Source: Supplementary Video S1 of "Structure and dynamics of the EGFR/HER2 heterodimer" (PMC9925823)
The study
The authors combine cryo-EM of the receptor ectodomains, biochemistry and live-cell imaging to examine how the growth factor receptors EGFR and HER2 assemble and behave at the plasma membrane of human breast cancer cells.

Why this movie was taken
It is part of the single-molecule description of endogenous EGFR. SUM159 cells (triple-negative breast cancer, very low HER2) were genome-edited so that EGFR carries a HaloTag, and sparsely labelled with JFX650-HaloTag ligand, so only a subset of receptors is visible. White spots on the left are labelled EGFR-Halo at the plasma membrane, imaged by TIRF microscopy; the right side is for the tracks computed from these spots, drawn as coloured lines (meaning of the colours not stated). Top row: no EGF; bottom row: EGF, 100 ng/mL. The time since EGF addition is not stated. Exposure 30 ms per frame (about 33 Hz); the printed clock runs from 0 to 4500 ms. No scale bar is visible.

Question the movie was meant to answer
How do individual EGFR molecules move at the plasma membrane, and does their movement differ between cells with and without EGF?

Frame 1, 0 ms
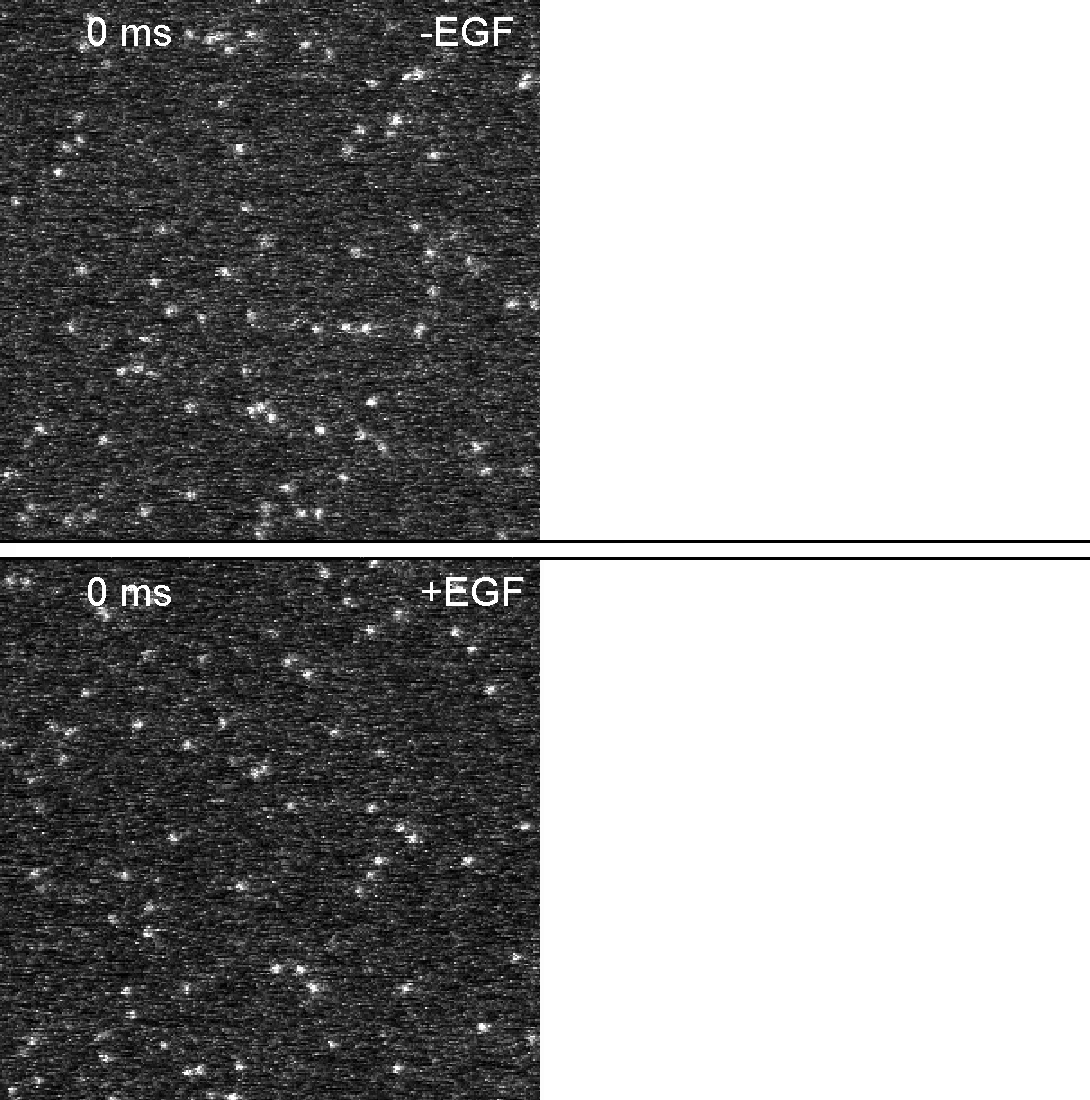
EGFR is a single-pass receptor kinase that drifts laterally in the plasma membrane. Work in many cells shows that EGF binding opens its ectodomain and exposes a dimerization arm. Two receptors then pair, their kinase domains form an asymmetric active dimer, and the phosphorylated tails recruit adaptors such as Grb2, leading to signalling and clathrin-mediated uptake. Each step could slow a receptor: pairing only modestly, by itself, while clustering, cytoskeletal obstacles or capture in coated pits could slow it far more. With very little HER2 in SUM159 cells, EGFR homodimers should be the main ligand-induced pairs. Endogenous tagging keeps receptor numbers near normal, and 100 ng/mL EGF (about 16 nM) should occupy most accessible receptors.

At time zero, labelled EGFR-Halo lies scattered as dozens of separate, diffraction-limited spots over the adherent membrane in both cells, at broadly similar density. Neither cell shows large receptor patches. Some spots are close neighbours, but that does not show binding, and because most receptors are dark, a lone spot may be a monomer or have an unlabelled partner. Oligomeric state therefore cannot be read here. The track panels are still empty, so mobility, the property being tested, is not yet measurable.

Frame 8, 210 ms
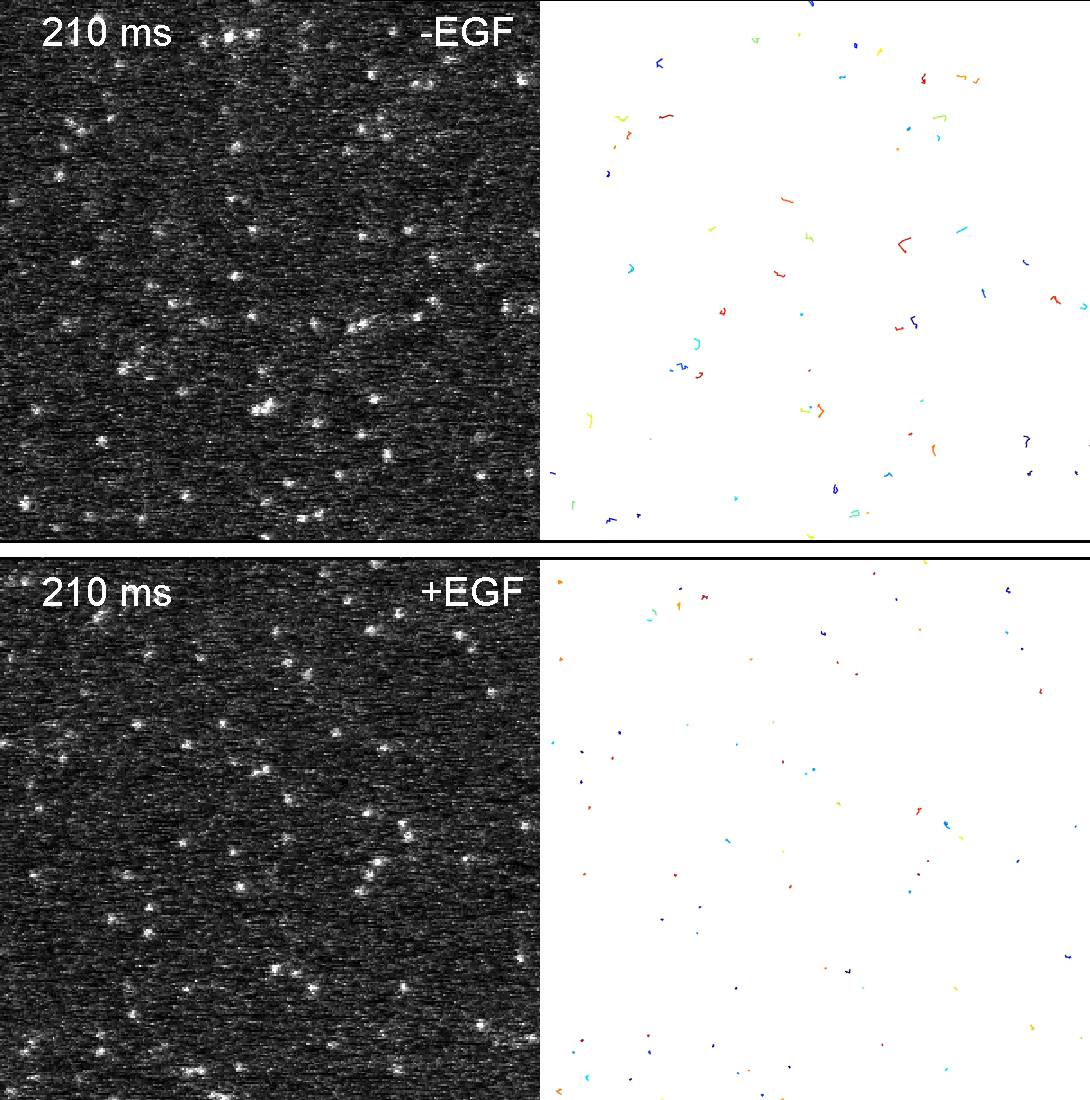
Within about a fifth of a second, the two receptor populations separate by mobility. Without EGF, many EGFR molecules wander through the membrane, and their tracks have grown into short, kinked paths pointing in all directions, as expected for thermally driven diffusion rather than directed transport. A minority barely move, so the unstimulated population is already mixed, although tracks that began late also look short. With EGF, most receptors stay almost where they were at time zero and leave dot-like tracks, where localization error may account for much of the remaining jitter; only a few shift noticeably.

Pairing alone should slow a receptor only modestly, so this strong restraint probably also involves clustering, binding to cortical or adaptor complexes, or capture in coated pits, none of which is labelled. In the unstimulated cell, a few neighbouring receptors draw into a brighter, partly merged group by 120 ms and remain close, but proximity below the optical resolution does not show binding.

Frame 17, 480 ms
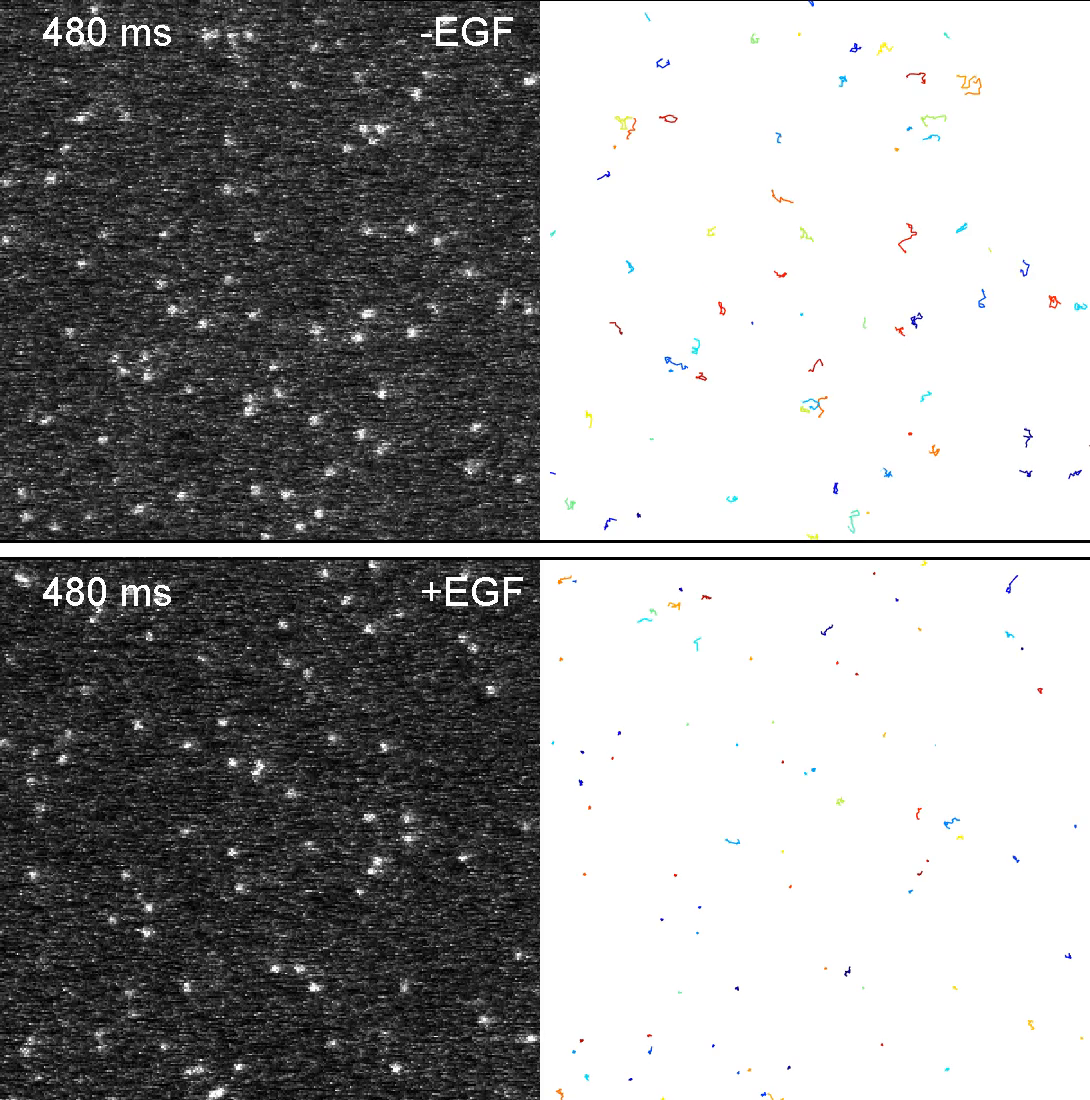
The difference in mobility holds over more than twice the time, so it reflects how the receptors are held rather than a momentary fluctuation. Without EGF, EGFR keeps exploring the membrane: many paths now bend, loop and double back over small areas. Random diffusion produces such folding, and transient corralling by the cortical actin meshwork could add to it, but these tracks are too short to separate the two.

The close group noted earlier stays together until about 420 ms, then loosens into distinguishable receptors by 480 ms. This favours a passing encounter or shared local confinement over a stable complex, though a brief interaction remains possible.

With EGF, most receptors still hold position, including a short row of neighbours that barely shifts, as expected if they are tethered or trapped. A minority draws longer paths, so the stimulated population is also mixed; these could be unliganded receptors, or ligand-bound ones not yet captured.

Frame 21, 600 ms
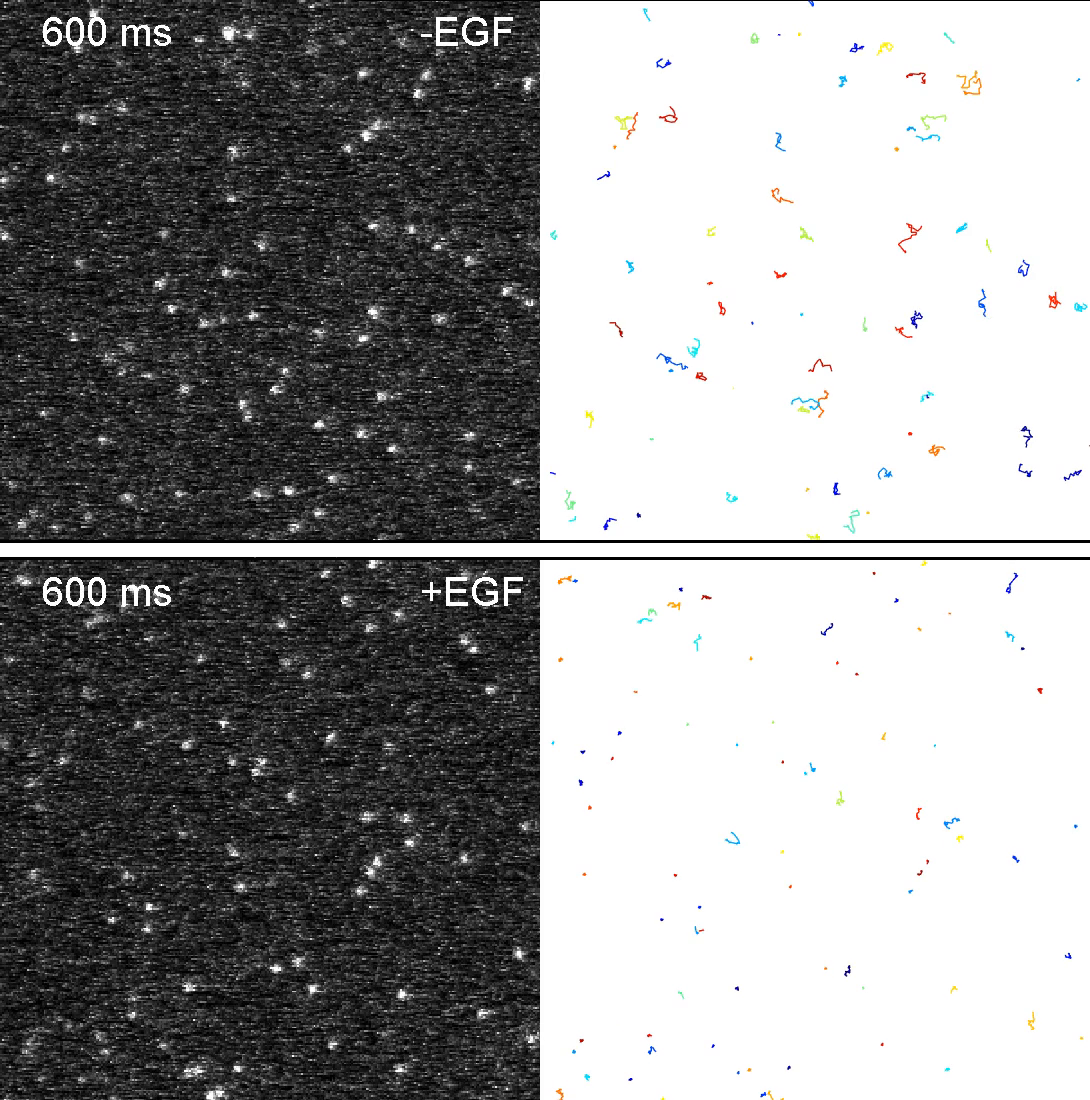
Unstimulated EGFR continues to diffuse, while most EGF-treated receptors remain held. Over these four exposures, several unstimulated receptors lengthen or fold back their paths, whereas the stimulated cell still leaves mainly dots and its short row of neighbours stays in place. A few stimulated receptors do extend their tracks, so the mobile minority persists.

Without EGF, about three close receptors elsewhere on the membrane, separable at 480 ms, crowd into one unresolved patch by 540 ms, then string out into a short line by 600 ms. Such quick crowding and reopening suits slow neighbours meeting by diffusion; shared confinement, perhaps by the actin meshwork or a membrane domain, and repeated weak contacts remain possible. The group followed earlier is instead coming apart: one member has moved off, and its last two blur together from 510 to 570 ms and are separable again at 600 ms. Its loosening at 480 ms was therefore the start of a real dispersal, and such closeness need not mean a lasting dimer.

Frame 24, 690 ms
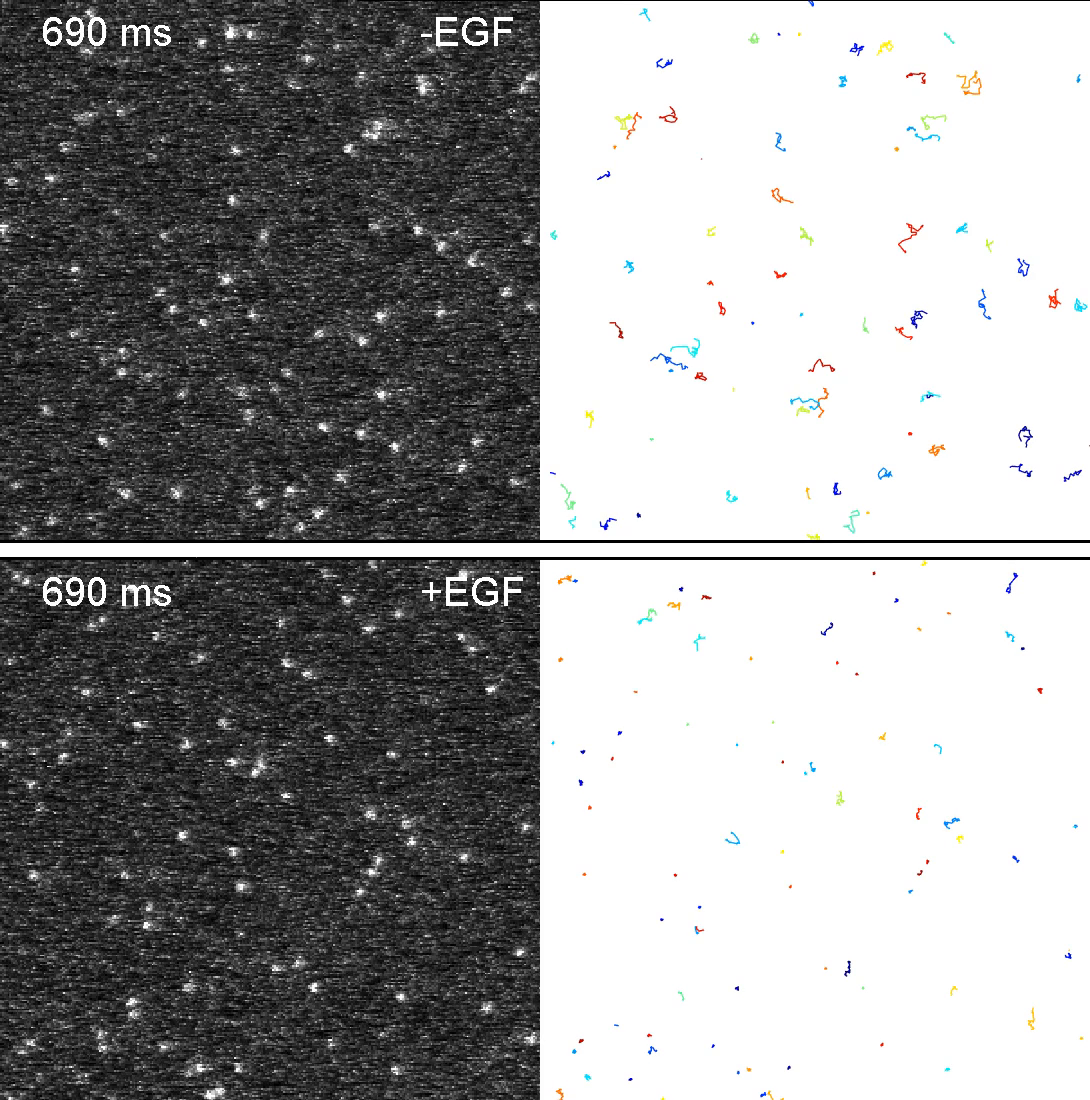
Unstimulated EGFR keeps making short, random excursions, while most EGF-treated receptors remain held. In 90 ms, several unstimulated tracks lengthen by small steps. One receptor moves sideways toward membrane that a neighbour's path has already covered, and others add kinks within ground they have already visited. The membrane there is passable to receptors, although local obstacles could still slow them.

Without EGF, the line of three persists, with two partly merged and the third apart. Another close pair, separable at 600 ms, forms one brighter spot by 690 ms. Overlap below the resolution limit could look the same as brief pairing, so this does not show dimerization.

With EGF, the short row of neighbours still barely moves. One receptor marked by only a dot at 600 ms now draws a curved path, so a mobile fraction remains. It may be unliganded or not yet captured. Its dot may simply have been a newly started track, so release from a trap cannot be inferred.

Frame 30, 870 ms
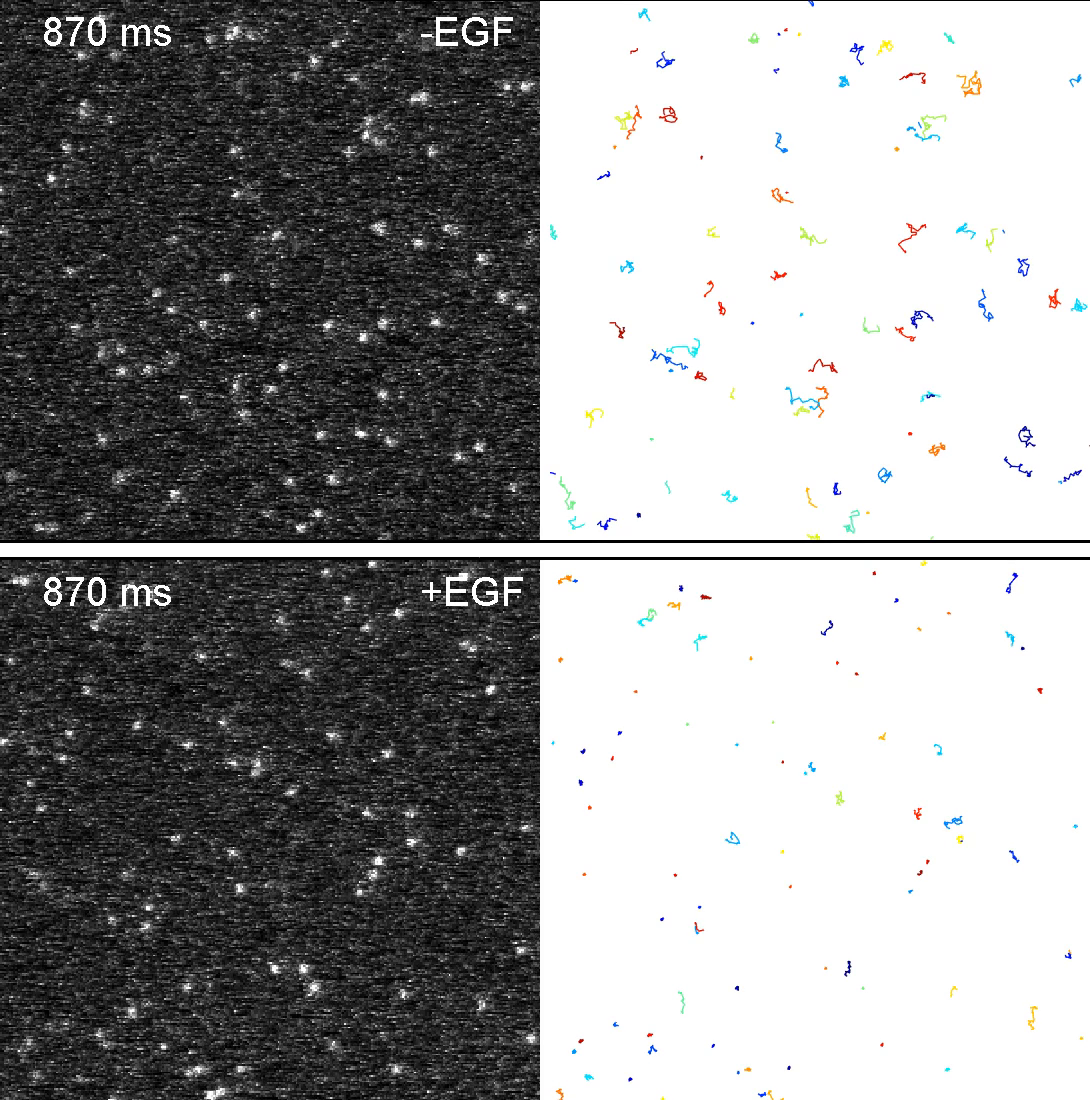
Without EGF, EGFR goes on diffusing, though much of its motion revisits the same membrane. Over 180 ms several paths curl into near-closed loops and one already tangled path becomes denser without spreading much, while others still lengthen outward. Random walks in two dimensions double back this often, and the receptors' mean squared displacement so far rises in proportion to time, about tenfold from 60 to 600 ms, as free diffusion predicts. Corralling by actin-based barriers, if present, must therefore affect few receptors or act below what these images resolve.

The unstimulated group of three strings out at 720 ms, crowds into a bright, unresolved patch at 780–810 ms, then loosens again by 870 ms. This second cycle argues against one lasting complex; repeated chance meetings, weak contacts or a shared patch of membrane would all look like this.

With EGF, the short row and many isolated receptors remain fixed in the TIRF images themselves, so their dot-like tracks are not simply tracks that ended early. The mobile minority persists: one receptor extends a path and another turns back into a small loop, showing local movement without a clear escape.

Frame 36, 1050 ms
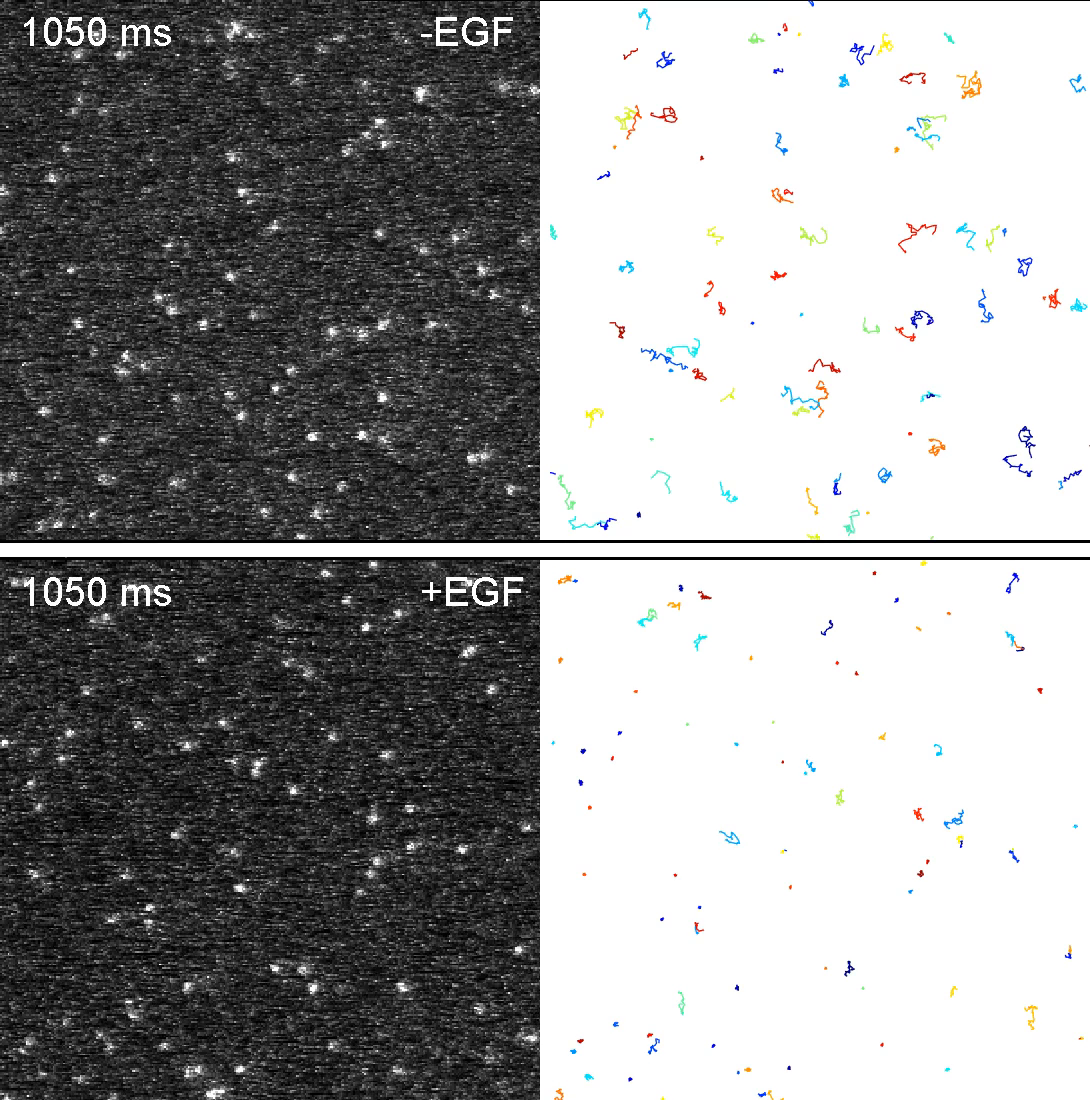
After about a second, EGF-treated EGFR is still mostly immobile, so whatever restrains it outlasts many of the steps that free receptors take. In other cells, coated pits persist for tens of seconds, so capture there would fit, but stable receptor clusters or cytoskeletal anchoring would fit equally well.

Without EGF, several receptors explore new membrane while others fold back into tangled paths. One receptor near the cell region's lower edge takes a run of steps until its path reaches ground a neighbour has explored, and other tracks lengthen in unrelated directions. This is still diffusion, without a common flow. A close pair stays near each other yet largely resolvable throughout, so neighbours need not fuse into one complex.

With EGF, the mobile minority also persists: two formerly separate tracks become joined by new steps, and their receptors now overlap in one brighter spot. This could be pairing, capture at a shared site or a chance encounter. Most other stimulated receptors add only jitter.

